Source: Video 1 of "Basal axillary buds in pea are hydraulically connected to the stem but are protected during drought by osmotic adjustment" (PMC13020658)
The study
The authors use optical dendrometers (fixed time-lapse cameras) to follow the size of basal axillary buds and the adjoining stem in pea (Pisum sativum cv. Torsdag), in well-watered plants and in plants deprived of water from day 20 to day 50 after sowing. Profile area is used as a proxy for growth and turgor.

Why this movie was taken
It shows one well-watered plant, replicate W2 (label, top right), watered every 2 days. Stem and node-2 bud are seen in profile; the stipules at this node were cut off on day 14 to expose the bud. The black bar is a fixed paper strip, a reference to correct for thermal expansion of the camera. No fluorescent markers; colours are natural. Images were recorded every 5 min; the movie's frame interval is not stated. The number at top left runs from 17 to 53, probably plant age in days (the text says recording ended on day 52). Lights were on 08:30–20:30. No scale bar.

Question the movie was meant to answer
How do the dimensions of the bud and the adjacent stem change, over each day and over weeks, in a well-watered plant?

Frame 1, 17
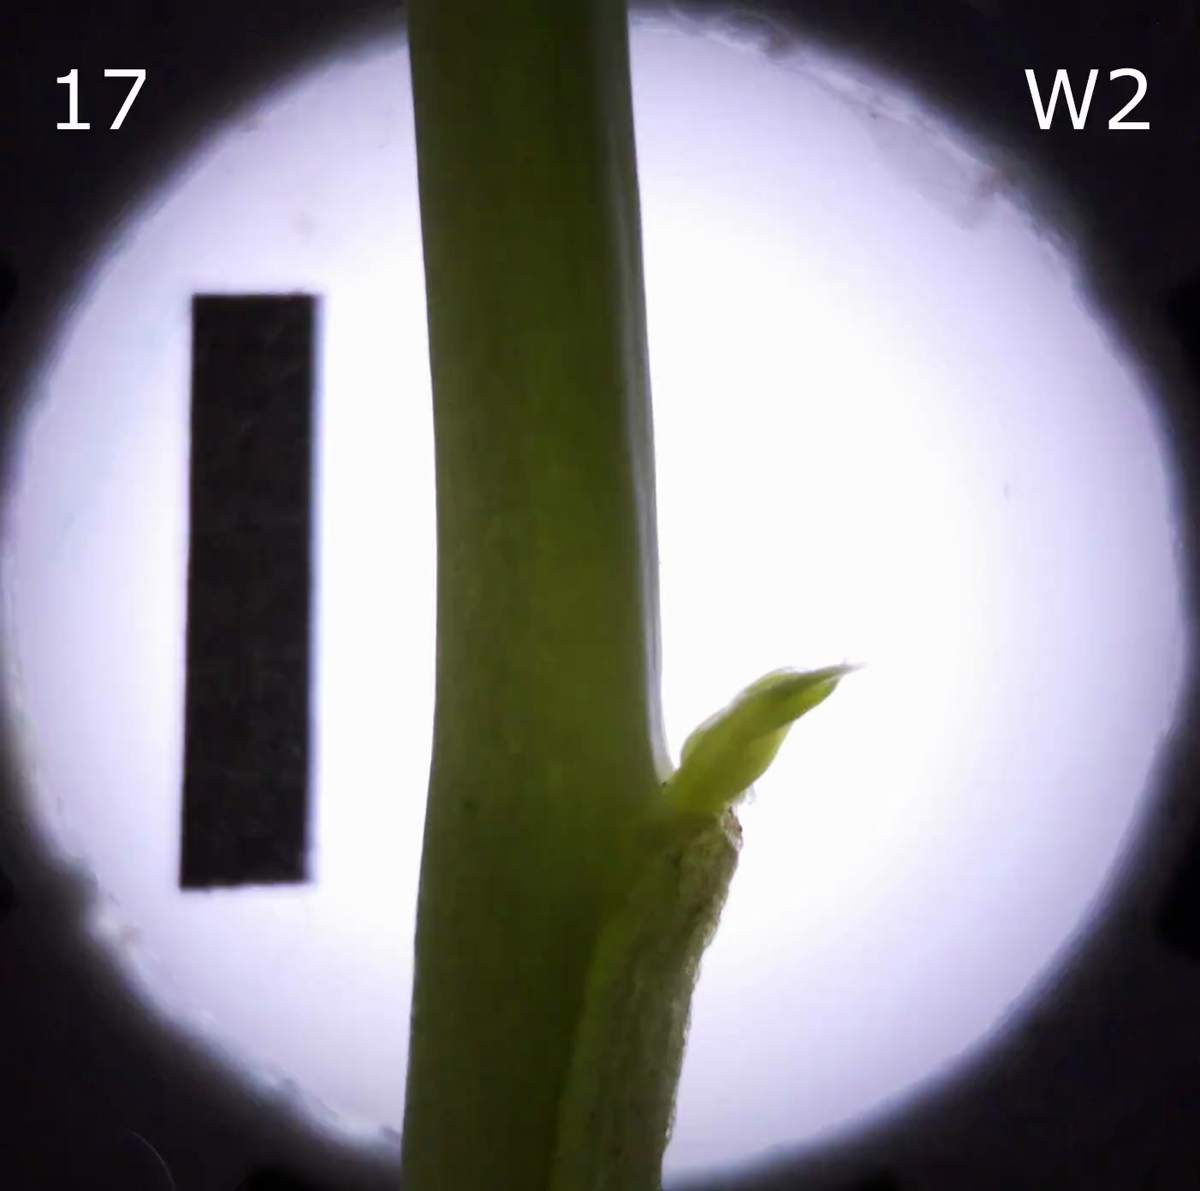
This is node 2 of a young pea shoot: a mature stem segment that carries water and sugars, and in its leaf axil a bud, a miniature shoot whose meristem is wrapped in its own young leaves. In pea generally, such basal buds are held back by the growing shoot tip through auxin moving down the stem, strigolactones and competition for sugar, while cytokinin and sucrose favour release.

Both organs owe their size to water as well as to growth. Turgor stretches the cell walls, and irreversible wall yielding with new cells gives lasting enlargement. By day, transpiration puts the xylem under tension and can draw water from the surrounding living tissue, which normally refills at night. The time-lapse can therefore separate reversible daily swelling and shrinkage from growth over weeks, here with water in steady supply.

At clock 17 the bud is green and still compact, about as long as the stem is wide, its young leaves folded together into a point with no expanded leaf or visible internode. The stem is green, with a smooth, unwrinkled outline, consistent with good hydration. The browned, dry edge beneath the bud is probably the healed cut left by stipule removal. One frame cannot show whether the bud is arrested or slowly growing.

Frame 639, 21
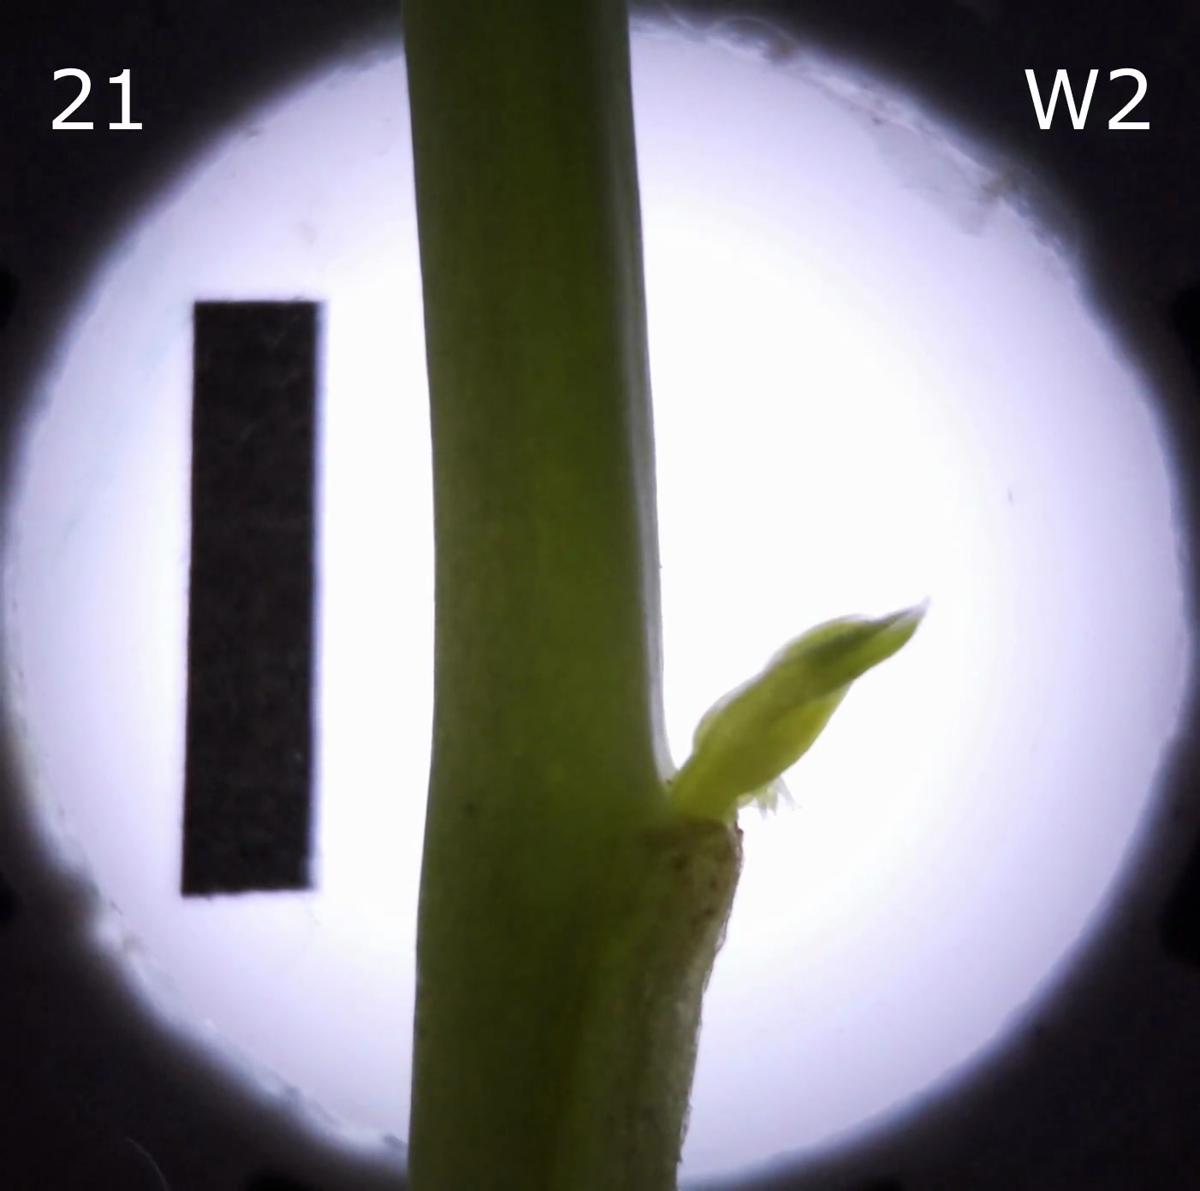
The bud is growing, which settles the question left open at clock 17: it lengthened by about 45% in some four and a half days and also became plumper. Because the gain persisted, it probably reflects lasting wall expansion, with turgor supplying the force and possibly new cells, rather than reversible swelling. Growth came in bursts. Most of it fell within day 17, when length rose by about 30%, fastest from midday into the evening; after three nearly flat days a second step of about 5% followed late on day 20, around the end of the light period. Water uptake or straightening of the tip may add to the first burst.

The adjacent stem widened by only about 1.5%, as expected if this older internode has finished most of its expansion. It does breathe daily, being roughly half a percent narrower in the light than at night, or nearer 1% once the opposite, apparent daily widening of the paper strip is allowed for. Transpiration probably draws water from its living cells by day, and they refill at night.

The bud's leaves remain folded into a point, with no clear internode or expanded blade, so sustained outgrowth is not yet established. Pale, tooth-like projections have become more exposed at its lower base, probably the margin of a small bract or stipule. The hormone or sugar signals allowing this growth cannot be identified from its shape.

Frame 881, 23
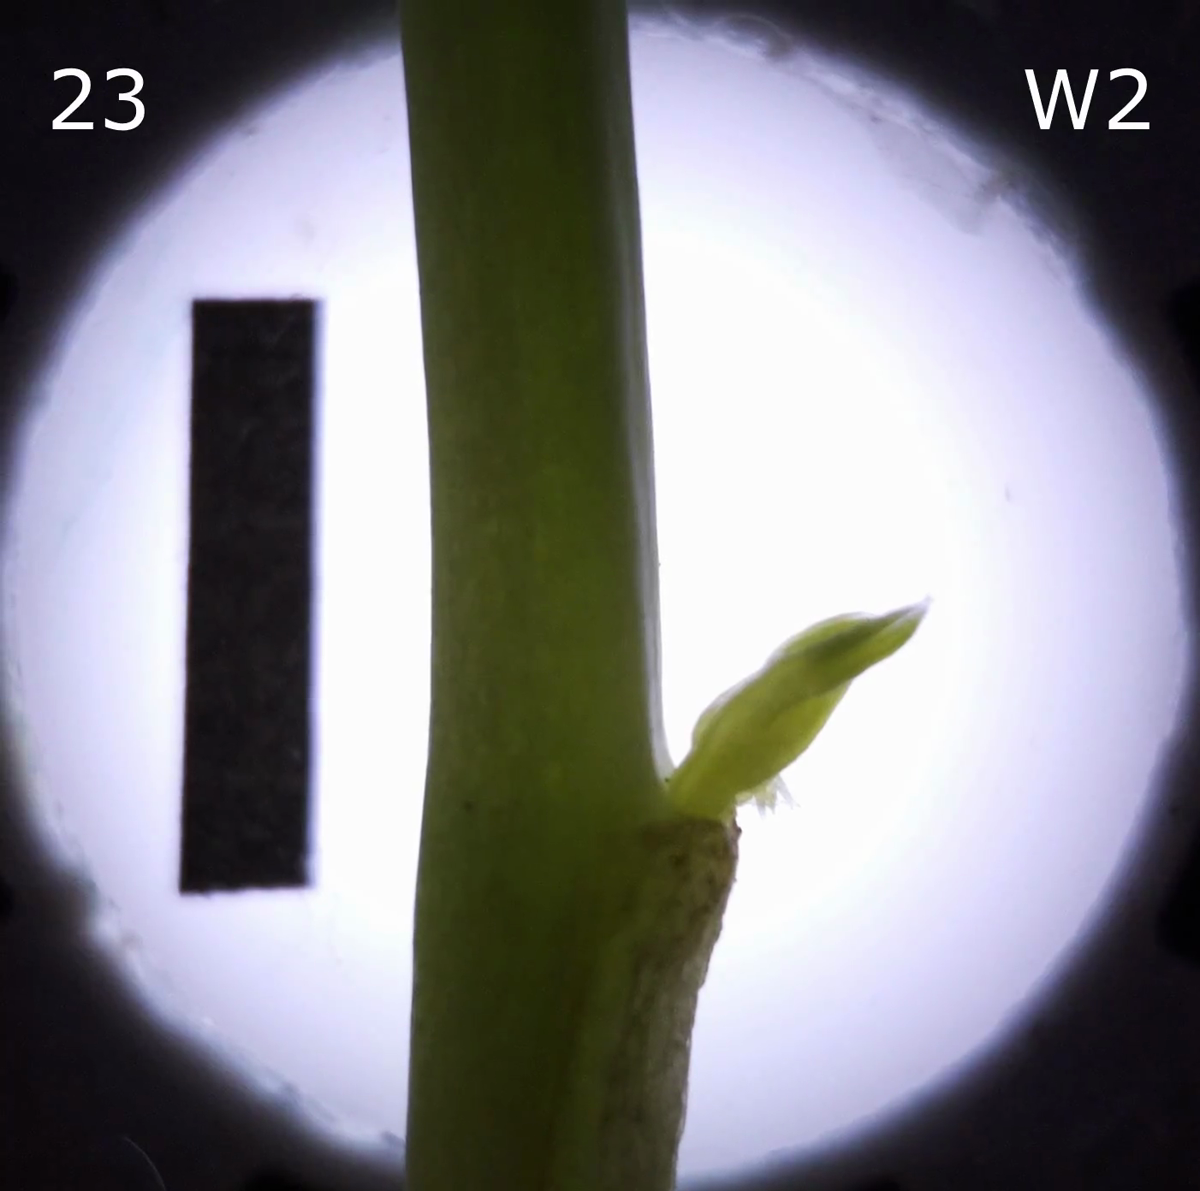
The bud has almost stopped growing: over nearly two days it lengthened by less than 1%, close to the measurement limit. The flat phase follows the two bursts on days 17 and 20, so those early enlargements did not lead directly into sustained outgrowth. The young leaves remain folded into the same point, with no new leaf emerging and no internode separating them.

The bud stays plump and the stem keeps its smooth outline, widening by under 1%, so neither looks short of water. Turgor alone is therefore probably not what limits the bud. Its walls may be yielding little and its meristem making few new cells, as expected if the main shoot still holds it back through auxin, strigolactone or competition for sugar, though the movie shows none of these signals. The stem continues its slight shrinkage in the light and refilling at night, by about half a percent to 1%, so the water supply keeps up with transpiration overnight. Any matching rhythm in the bud is no larger than the measurement scatter.

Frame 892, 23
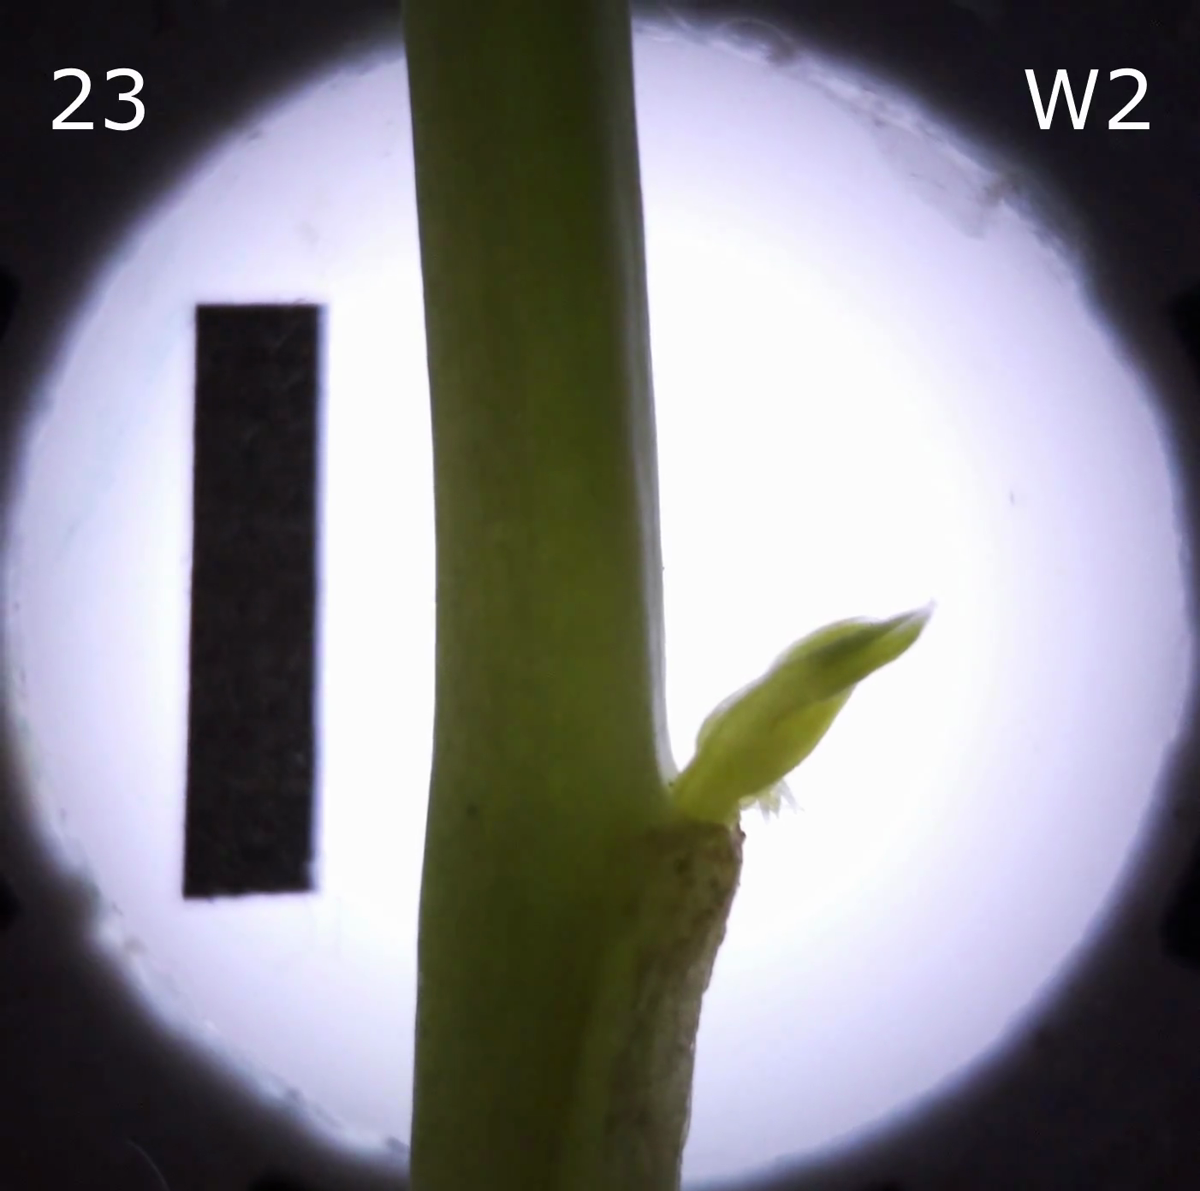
The bud kept its size through this short interval, about two hours of one morning early in the light period, as the camera's daily warming places it. Its length and plumpness show no measurable difference, and its young leaves remain closed, so no growth burst like those on days 17 and 20 occurred; those came later in the day.

The stem narrowed by about a quarter of a percent at most, which is near the measurement limit but in the direction of its usual daytime shrinkage. Leaves opening their stomata in the light would pull on the xylem and draw a little water from the surrounding living cells, while roots supplied with water probably replace most of what is lost. The paper strip appears slightly wider over the same period, so camera warming cannot explain a narrower stem. The pause fits the slow growth inferred earlier, but two hours are too short to tell arrest from very slow growth.

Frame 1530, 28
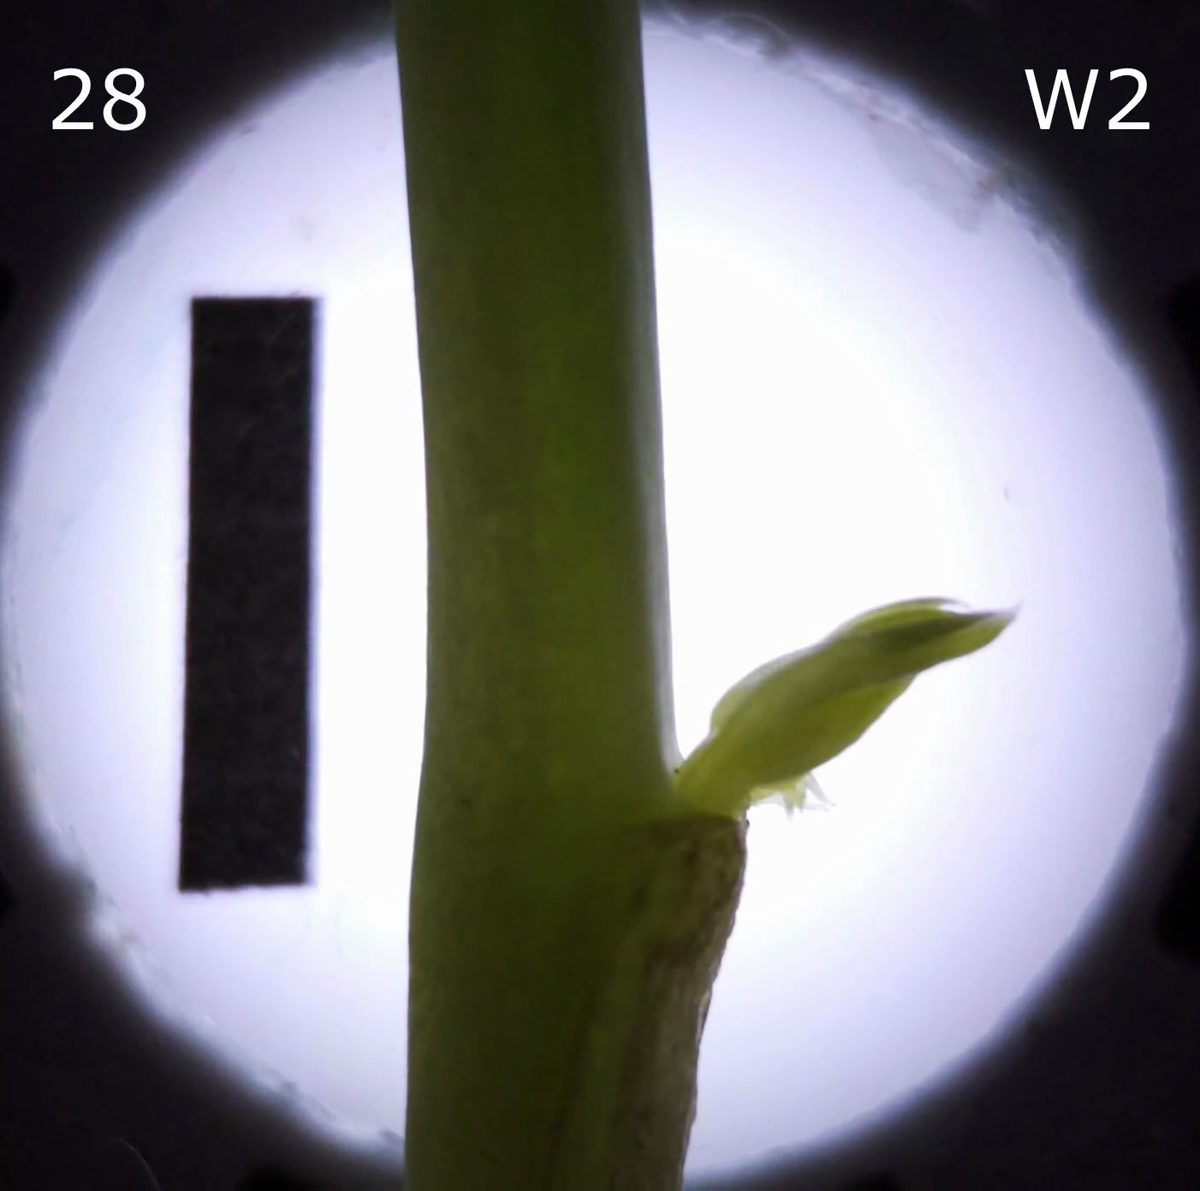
The bud has resumed growth after its pause, lengthening by about 22% by day 28. It does so in steps that begin in the last hours of light and run into the night: about 3% late on day 23, similar small gains on most of the following days, then about 7% late on day 27, with almost no lengthening in the middle of the day. This timing suggests that falling transpiration raises turgor above what the walls need to yield. In temperate trees, stem growth is likewise mainly nocturnal (PMC8457160). A clock-driven or sugar-driven rhythm could also contribute. The bud's body thickens and leans farther from the stem, so part of the tip's final advance is reorientation. The outer young leaves begin to part near the tip, but no blade has expanded and no internode is clear, so this remains bud enlargement rather than a new branch.

The stem widens by about 7% while the fixed strip keeps its size. This qualifies my earlier view that its expansion was essentially over. Cambial growth and enlarging cells probably contribute. On this rising trend it still narrows by about half a percent each day and refills at night. The bud's much larger proportional gain points to its own wall yielding and perhaps cell division. Hormonal restraint may have eased, but neither hormones nor sugar are visible here.

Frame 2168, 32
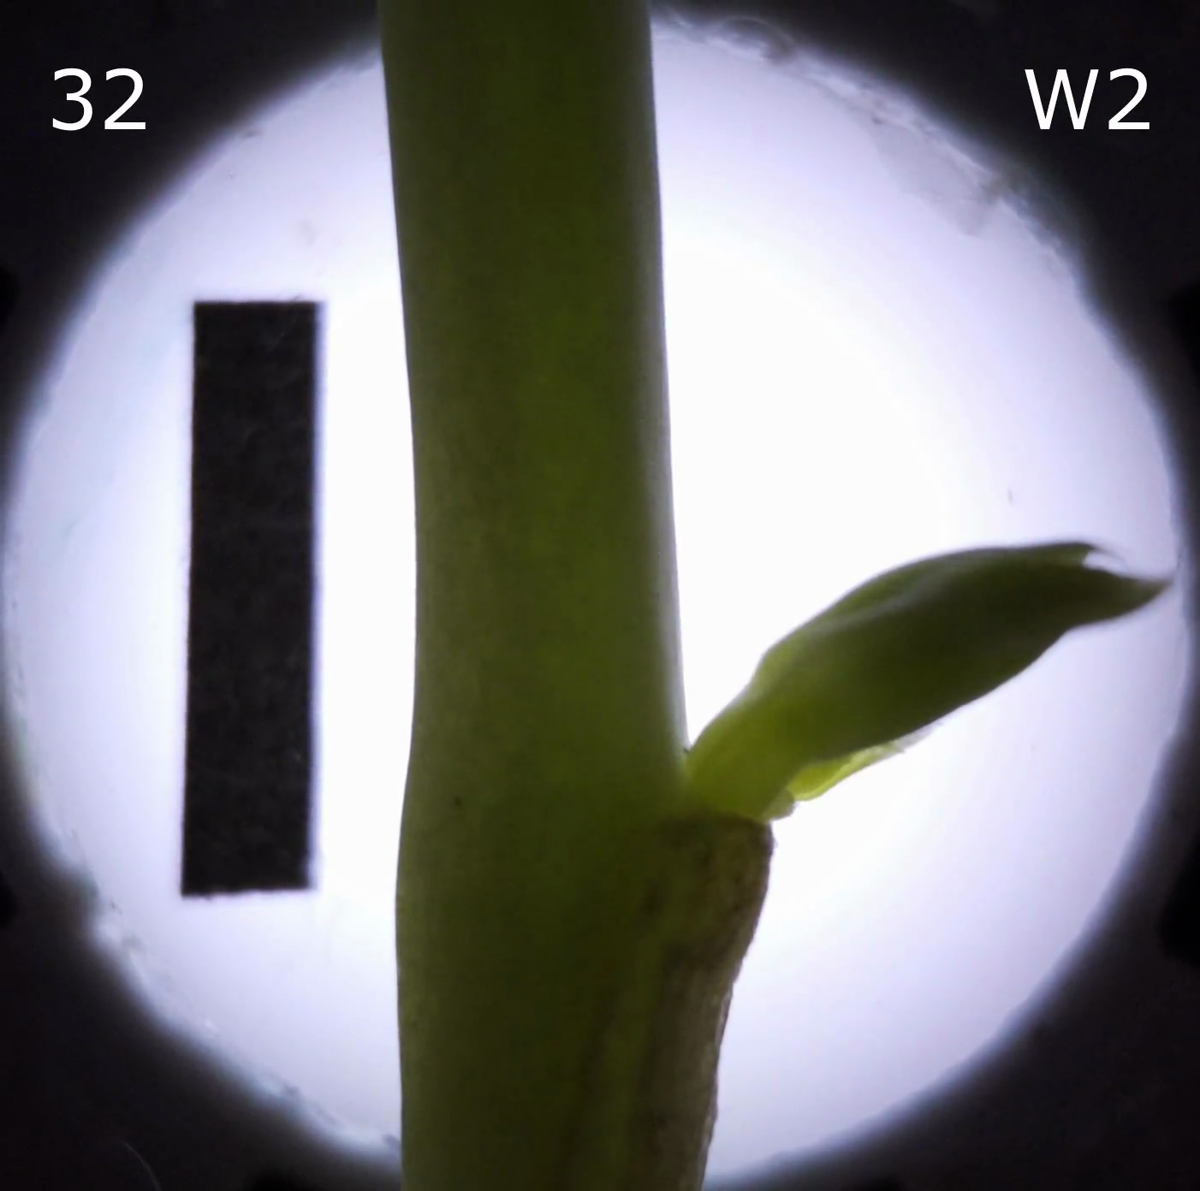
The bud is now in sustained outgrowth: from day 28 to day 32 it lengthens by about two fifths and thickens too, so its profile area roughly doubles. Elongation is fastest from late on day 29 into the first hours of day 30, when the bud gains more than a tenth in about eight hours, and it then slows to almost nothing during day 31. The gain is kept, which favours irreversible wall yielding, probably with cell division, over simple refilling with water. The young leaves also let less light through, as thicker tissue and more chlorophyll would. They may be starting to supply some of the bud's own sugar.

The leaves remain folded apart from their parting tips, but a stouter pale neck now separates them from the stem, possibly the first internode beginning to extend. The toothed bract has enlarged and lies along the bud's underside.

The stem widens by another 8% or so beside an unchanged strip, supporting continued radial growth, probably from cambium and enlarging cells. Fine water droplets coat it briefly early in the light on days 29 and 32, while the bud stays dry; they are probably condensation. Stem and bud are growing together, so water supply appears adequate for both. Whether auxin or strigolactone restraint has weakened is not shown.

